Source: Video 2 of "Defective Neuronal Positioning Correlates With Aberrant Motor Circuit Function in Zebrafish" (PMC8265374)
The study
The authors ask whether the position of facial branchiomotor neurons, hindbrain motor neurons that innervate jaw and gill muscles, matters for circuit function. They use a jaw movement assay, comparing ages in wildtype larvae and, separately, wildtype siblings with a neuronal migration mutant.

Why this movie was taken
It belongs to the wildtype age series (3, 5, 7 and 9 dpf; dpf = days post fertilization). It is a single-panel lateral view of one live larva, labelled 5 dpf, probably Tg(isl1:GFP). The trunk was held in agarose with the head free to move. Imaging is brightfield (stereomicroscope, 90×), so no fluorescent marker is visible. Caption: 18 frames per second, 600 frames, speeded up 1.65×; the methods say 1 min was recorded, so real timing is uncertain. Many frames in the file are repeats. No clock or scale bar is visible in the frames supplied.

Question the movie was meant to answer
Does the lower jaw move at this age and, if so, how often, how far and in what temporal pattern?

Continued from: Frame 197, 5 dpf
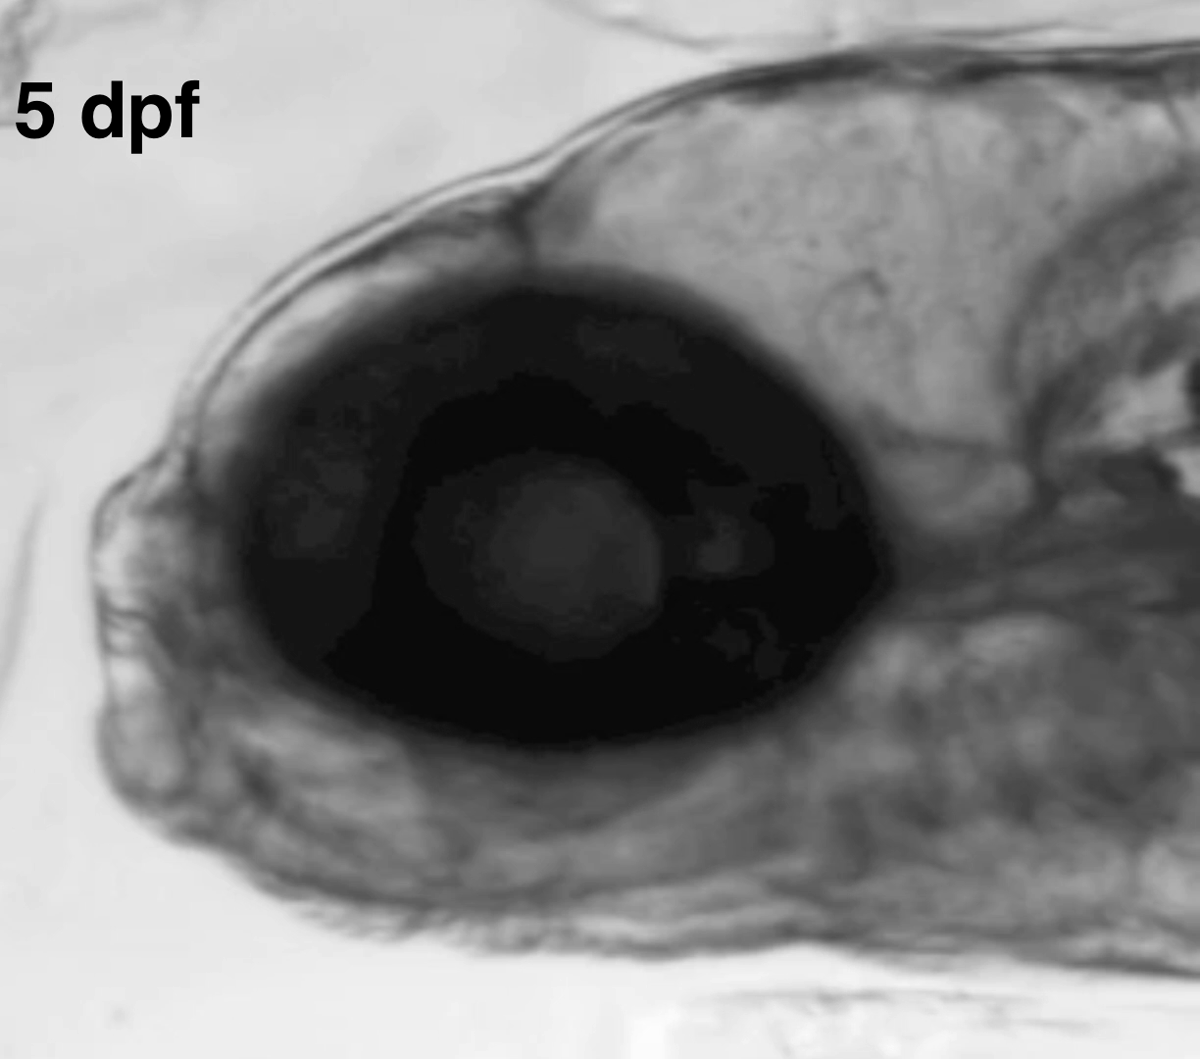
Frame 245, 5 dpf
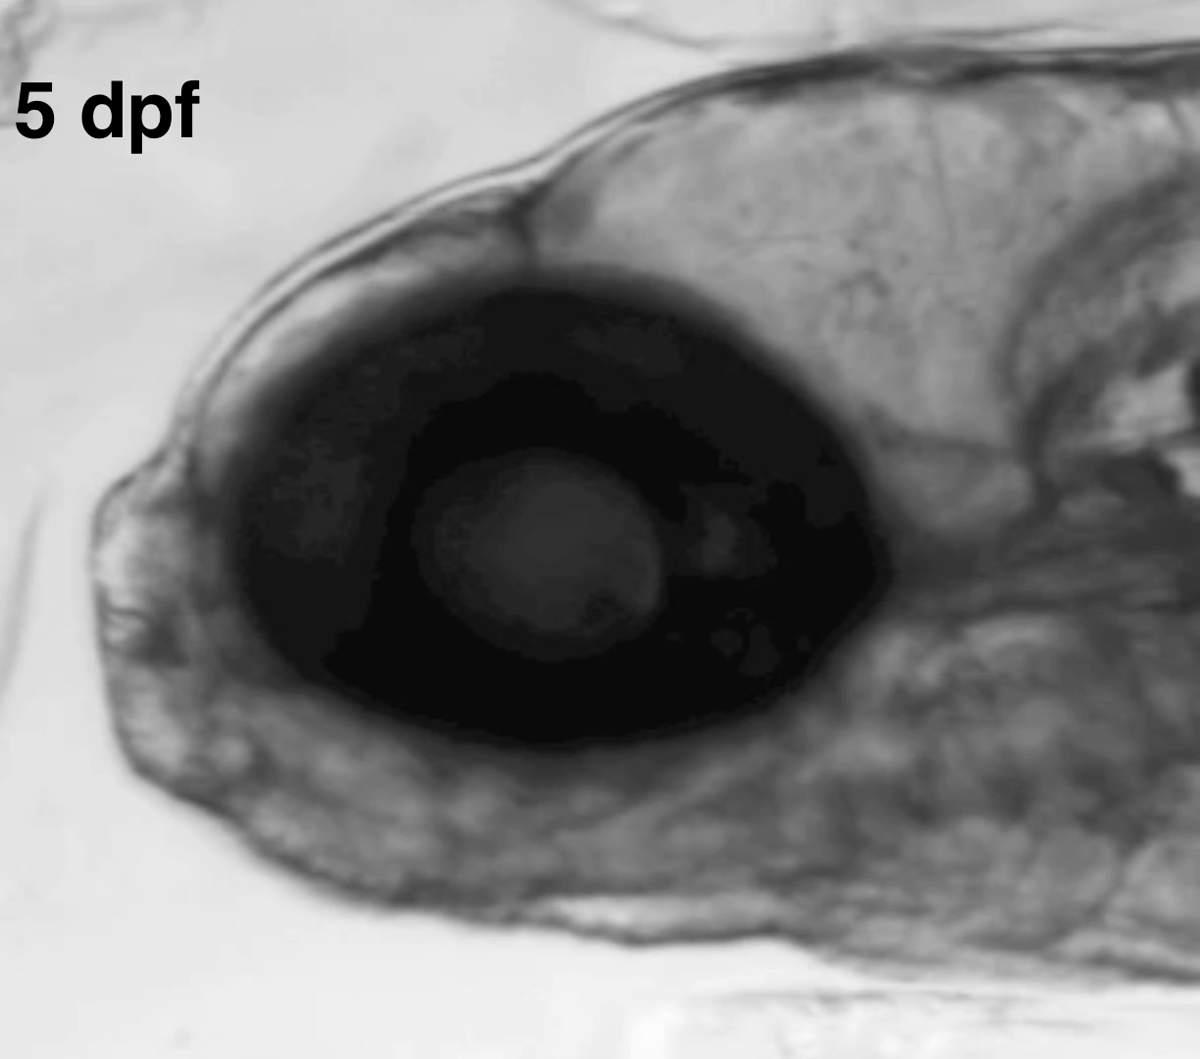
The lower jaw completes its out-and-back movement, then the hyoid apparatus changes posture twice without a clear gape. The chin is drawn back early and the notch between the lips shallows, so the earlier bulge was a reversible stroke. Adductor mandibulae contraction probably closed the jaw, although falling mouth pressure or elastic recoil could have contributed.

The floor then moves nearer the eye and its skin turns smooth, stays so for a short while, and refolds. Near the end the chin blurs outward with a faint second outline, a weaker repeat of the jaw stroke, as the floor smooths again; the chin then pulls back while the floor behind it flattens and lies nearer the eye, and the gill-region underside sits slightly lower. Rearward hyoid pull by the sternohyoideus could stretch the skin this way, perhaps with interhyoideus relaxation. The jaw tissue stays blurred while the posture is held, so a shift in depth probably contributes.

The eye stays at its level during the switch, as does the forehead. I earlier treated smooth skin as a sign of a lowered floor; it now looks more like a sign of skin tension. Movements recur, but no regular rhythm is established.

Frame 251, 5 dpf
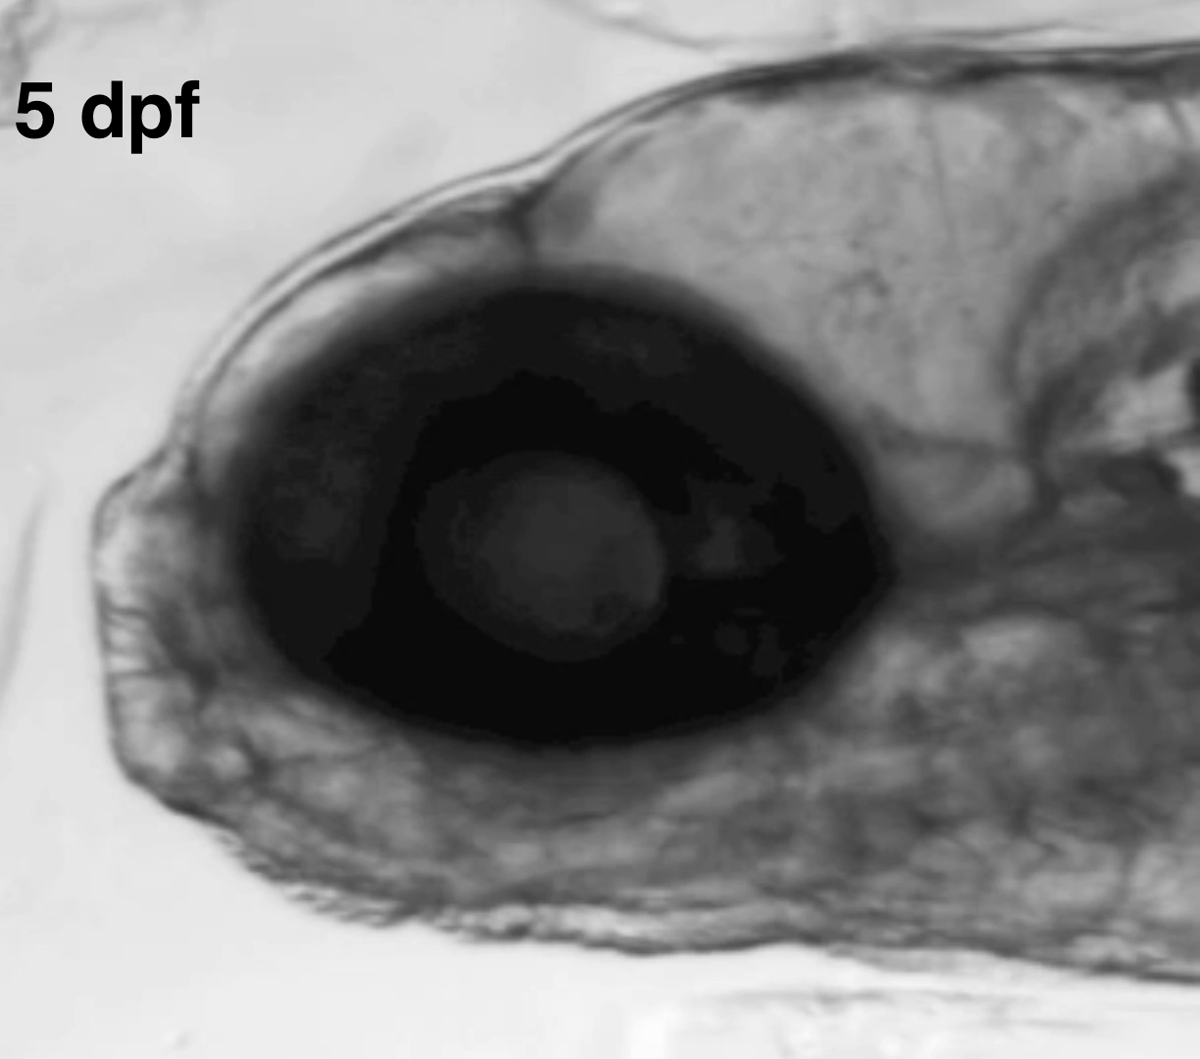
The hyoid apparatus snaps back from its stretched posture, probably sliding forward toward the chin and slackening the skin between them. In one step, fine folds return from chin to hyoid region and the layered tissue below the front of the eye rearranges. The outline behind the chin sits farther from the eye than before, by about 2% of the eye's height, while the gill-region underside rises slightly. The chin moves forward and down a little with the floor. Folding without a lift supports reading the folds as skin slack, so my earlier use of them as a sign of a raised floor was too simple.

Contraction of the interhyoideus and posterior intermandibularis could draw the hyoid forward and pull the chin down with it, but sternohyoideus release with recoil would look similar. The tissue also becomes sharper, so some movement toward or away from the viewer may contribute.

The eye shifts slightly back without sinking, so it does not follow the floor here. New creases cross the closed lips and there is no gape. The switch is fast; its rhythm remains unproven.

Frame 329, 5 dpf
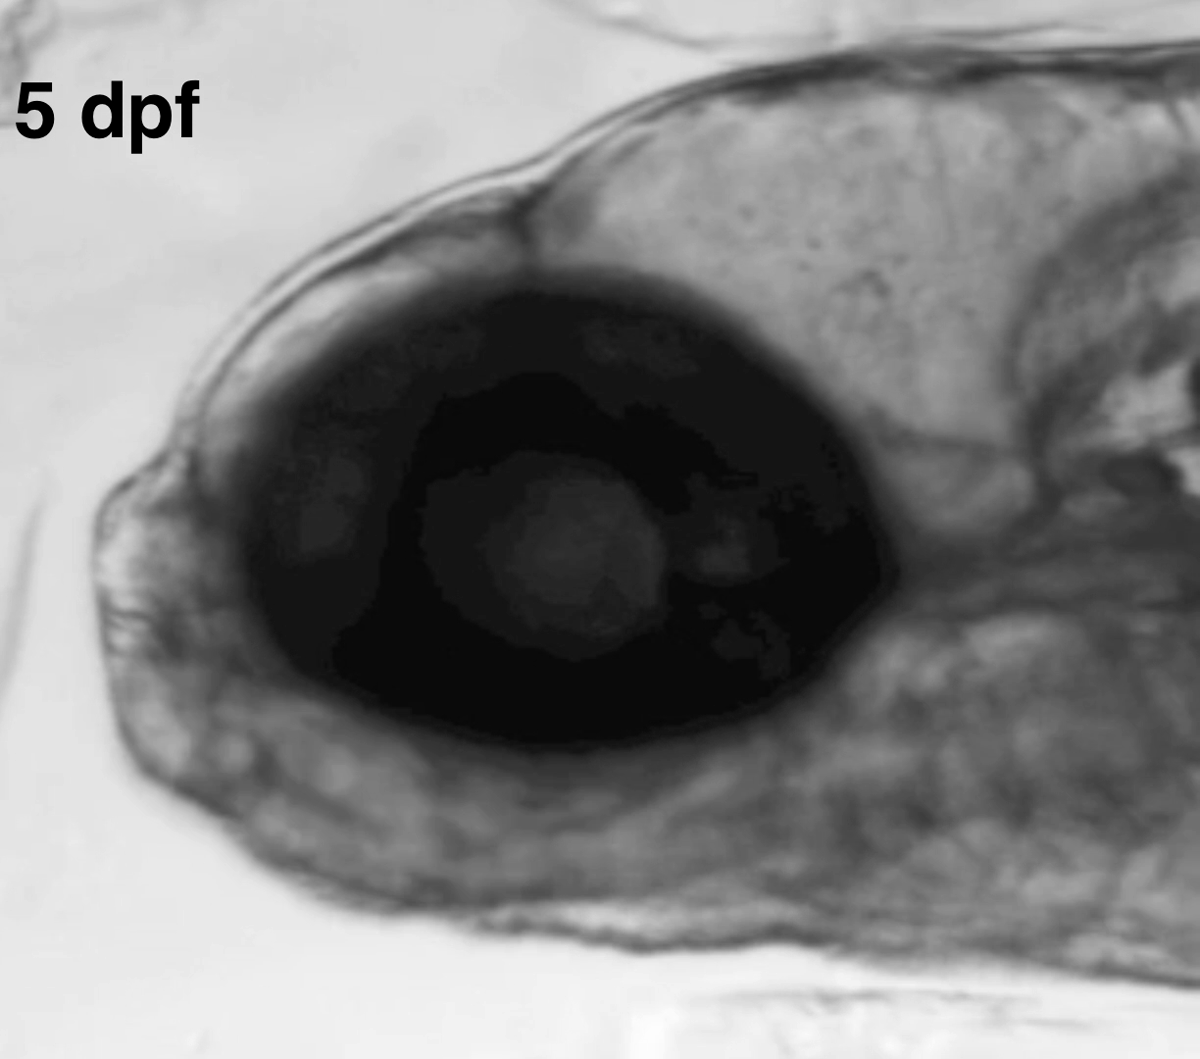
The mouth floor now makes a slower movement than any so far, then the hyoid apparatus probably slides back and stretches the skin again. Early in the interval the floor creeps toward the eye over several successive steps, by about 2 to 3% of the eye's height, with the gill-region underside rising too. It then drops back in one step as the snout and forehead tip up. Slow lifting fits a gradual build-up of interhyoideus and posterior intermandibularis tension, ended by release or by a sternohyoideus pull; passive drift of the head is too small to explain it.

After a quiet folded hold, the folds vanish in one quick step, the outline behind the chin smooths and lies slightly nearer the eye, and the gill-region underside sits slightly lower. This closely repeats the previous stretch, which suggests a favoured second posture. Sternohyoideus pull with the interhyoideus relaxing would fit; recoil after interhyoideus relaxation alone is also possible. The jaw and floor tissues blur while the brain stays sharp, so local movement out of focus may exaggerate the loss of folds.

The creases across the lips fade, the chin draws back slightly, and there is no gape. The eye hardly moves during this stretch.

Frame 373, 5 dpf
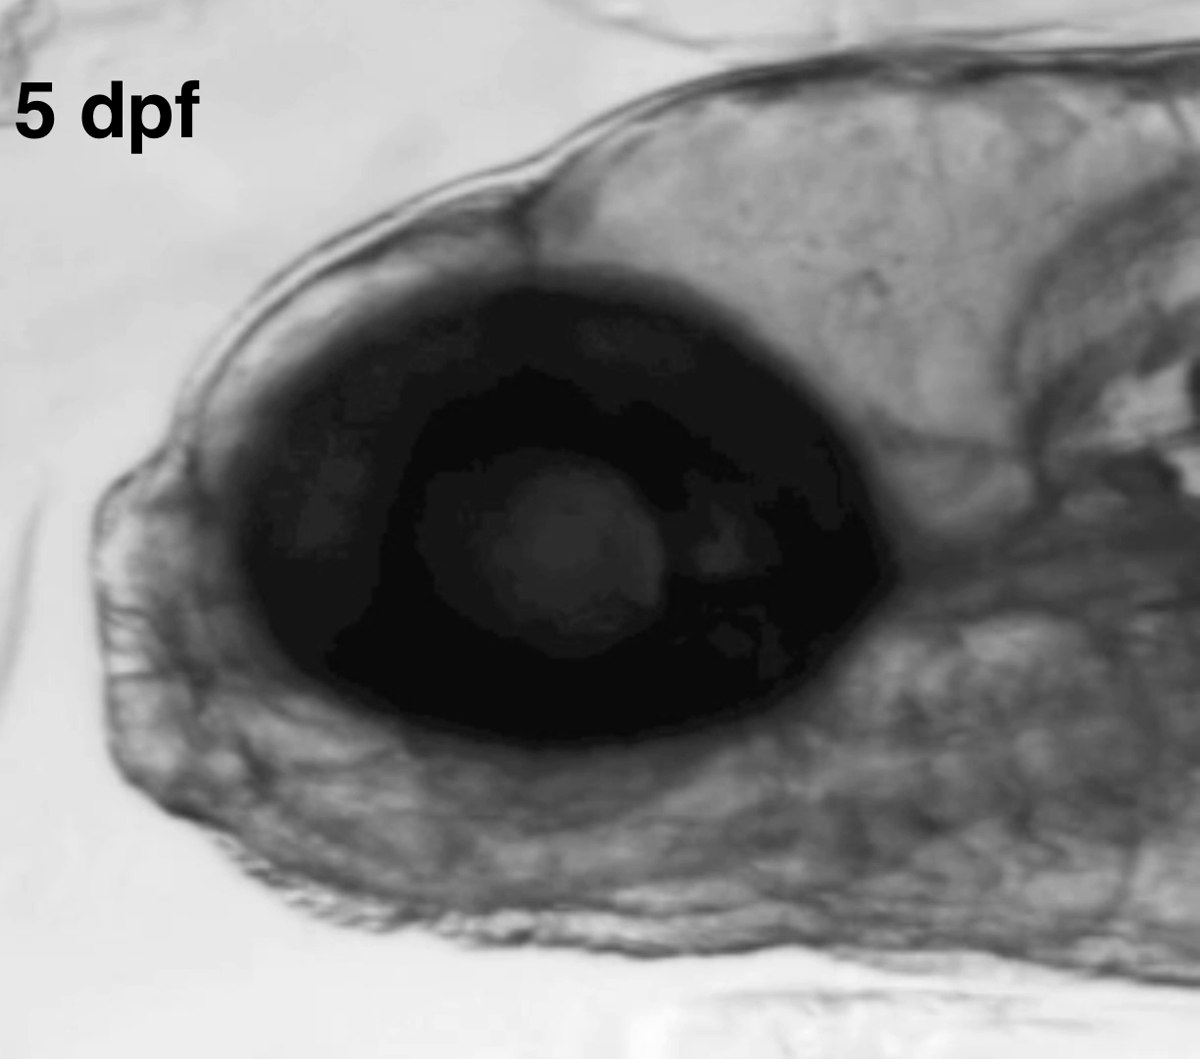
The hyoid apparatus returns quickly to its slack-skin posture, probably by sliding forward, and then makes two shallow lifts from it. Fine folds reappear early from chin to hyoid region and the layered jaw tissue sharpens, so part of the change may be movement back into focus, but the floor outline behind the chin also sits farther from the eye. The chin becomes squarer and edges forward and down as creases return across the closed lips; there is no gape. Later the floor behind the chin rises slightly toward the eye and returns, then does so again with a partial loss of folds.

The stretched postures have been brief and the folded one keeps returning, so folding may be closer to rest than I assumed. The stretches and lifts could then be the active strokes, driven by the sternohyoideus or interhyoideus, with recoil folding the skin again; tonic interhyoideus activity could also maintain the folded state.

The eye shifts slightly forward early on, but the brain shifts with it, so this is the head and not the eye. Small strokes recur, but a regular rhythm is not established.

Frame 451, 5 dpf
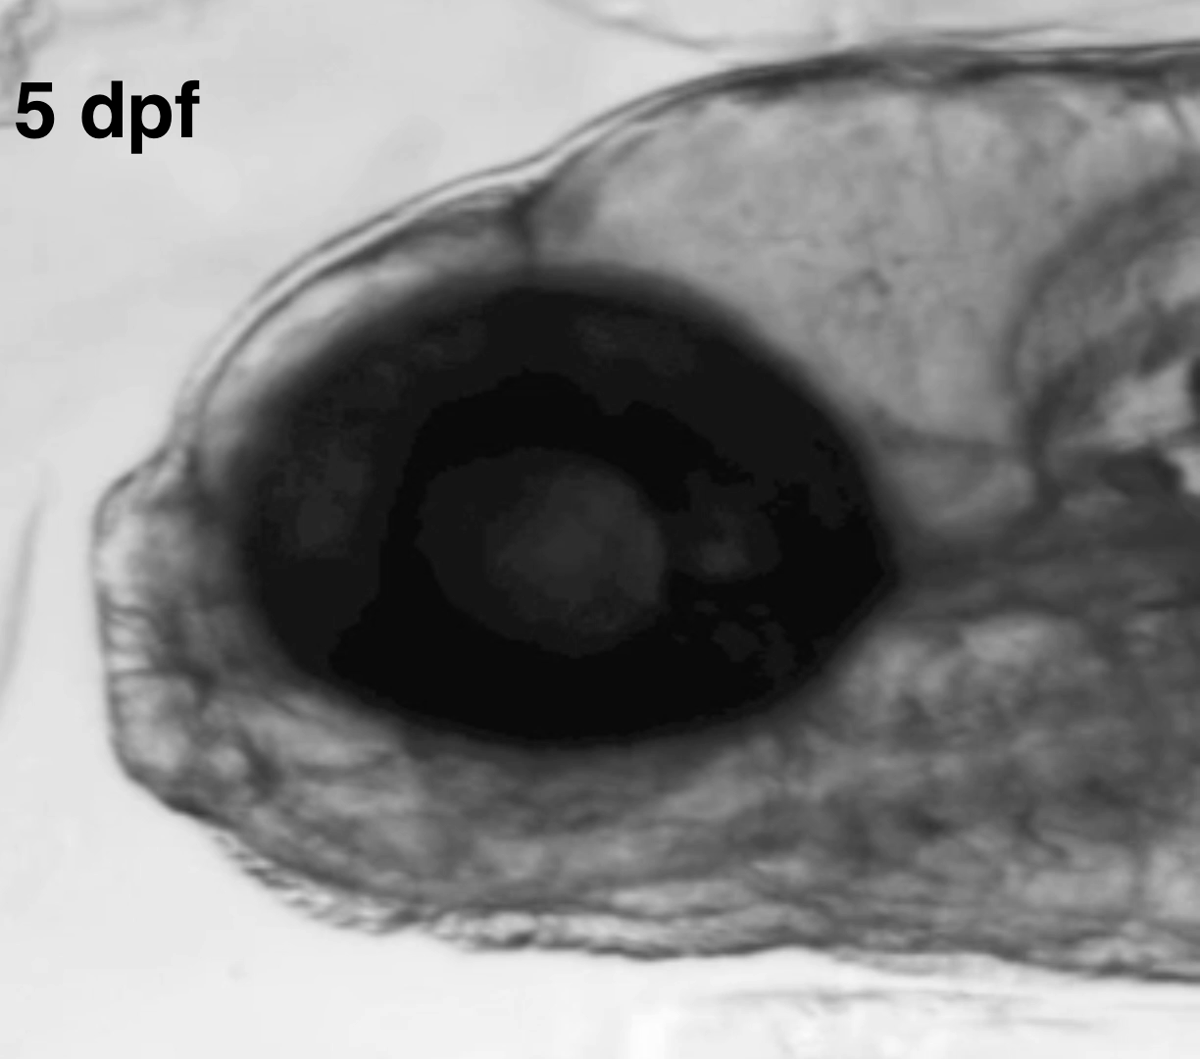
The hyoid apparatus makes one full stretch-and-return stroke early in this interval, then settles into a folded hold. The folds from chin to hyoid region vanish in one step, the floor behind the chin moves nearer the eye by 2 to 3% of the eye's height, and the chin and jaw tissue blur while the brain stays sharp. In the next step the folds return and the floor drops past its earlier level, with the gill-region underside lower and the snout and forehead tipped up slightly, before coming back to the usual folded line. A faint halo around the chin suggests the jaw tip moved as well, but the lips show no gape.

This looks like a two-part stroke: first a raised, stretched floor, then a brief expansion. Hyoid lift or rearward pull followed by sternohyoideus depression and slight epaxial head lifting would fit, and it resembles a shallow pump, though no water flow is visible.

After that the chin makes one slight dip and the floor otherwise stays folded and creased for the rest of the interval. The return supports the folded posture as the default between strokes. Elastic recoil alone could keep it, or low, steady interhyoideus and adductor mandibulae activity.

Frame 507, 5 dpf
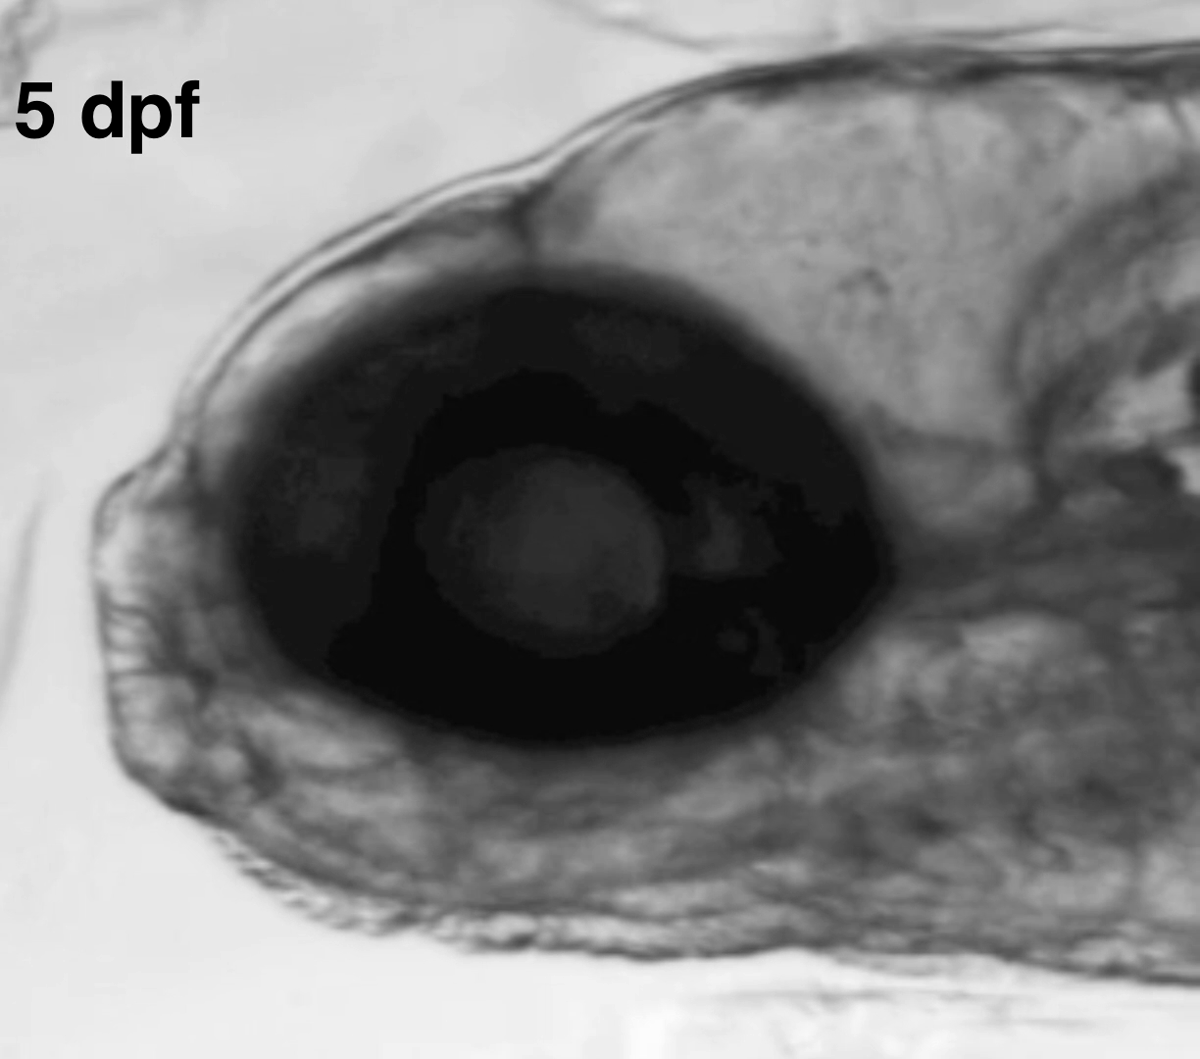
The larva pushes its lower jaw tip out and back again early in this interval, then returns to the folded hold. The chin bulges forward and down by about 6% of the eye's height, with the closed-jaw outline still faintly visible behind the bulge, so the jaw moved out for only part of a single exposure. A notch forms between the lips, the floor folds blur away, and the floor and gill-region underside rise slightly, while the brain stays sharp. The stroke then reverses, and the snout and forehead tip up slightly as the floor settles.

This repeats the earlier chin strokes in form and size. The protractor muscles, interhyoideus with posterior intermandibularis, could raise the hyoid and draw the jaw down onto it while the adductor mandibulae relaxes; that would explain a rising floor with a falling chin. It is probably a shallow opening, but no open gap can be resolved, so I would not call it a gape.

The folds and creased lips then persist. Late in the interval there is a slight blur and the floor sinks a little with another small upward tip of the head, then recovers. The jaw is therefore active between quiet spells, and nothing here shows a regular rhythm.

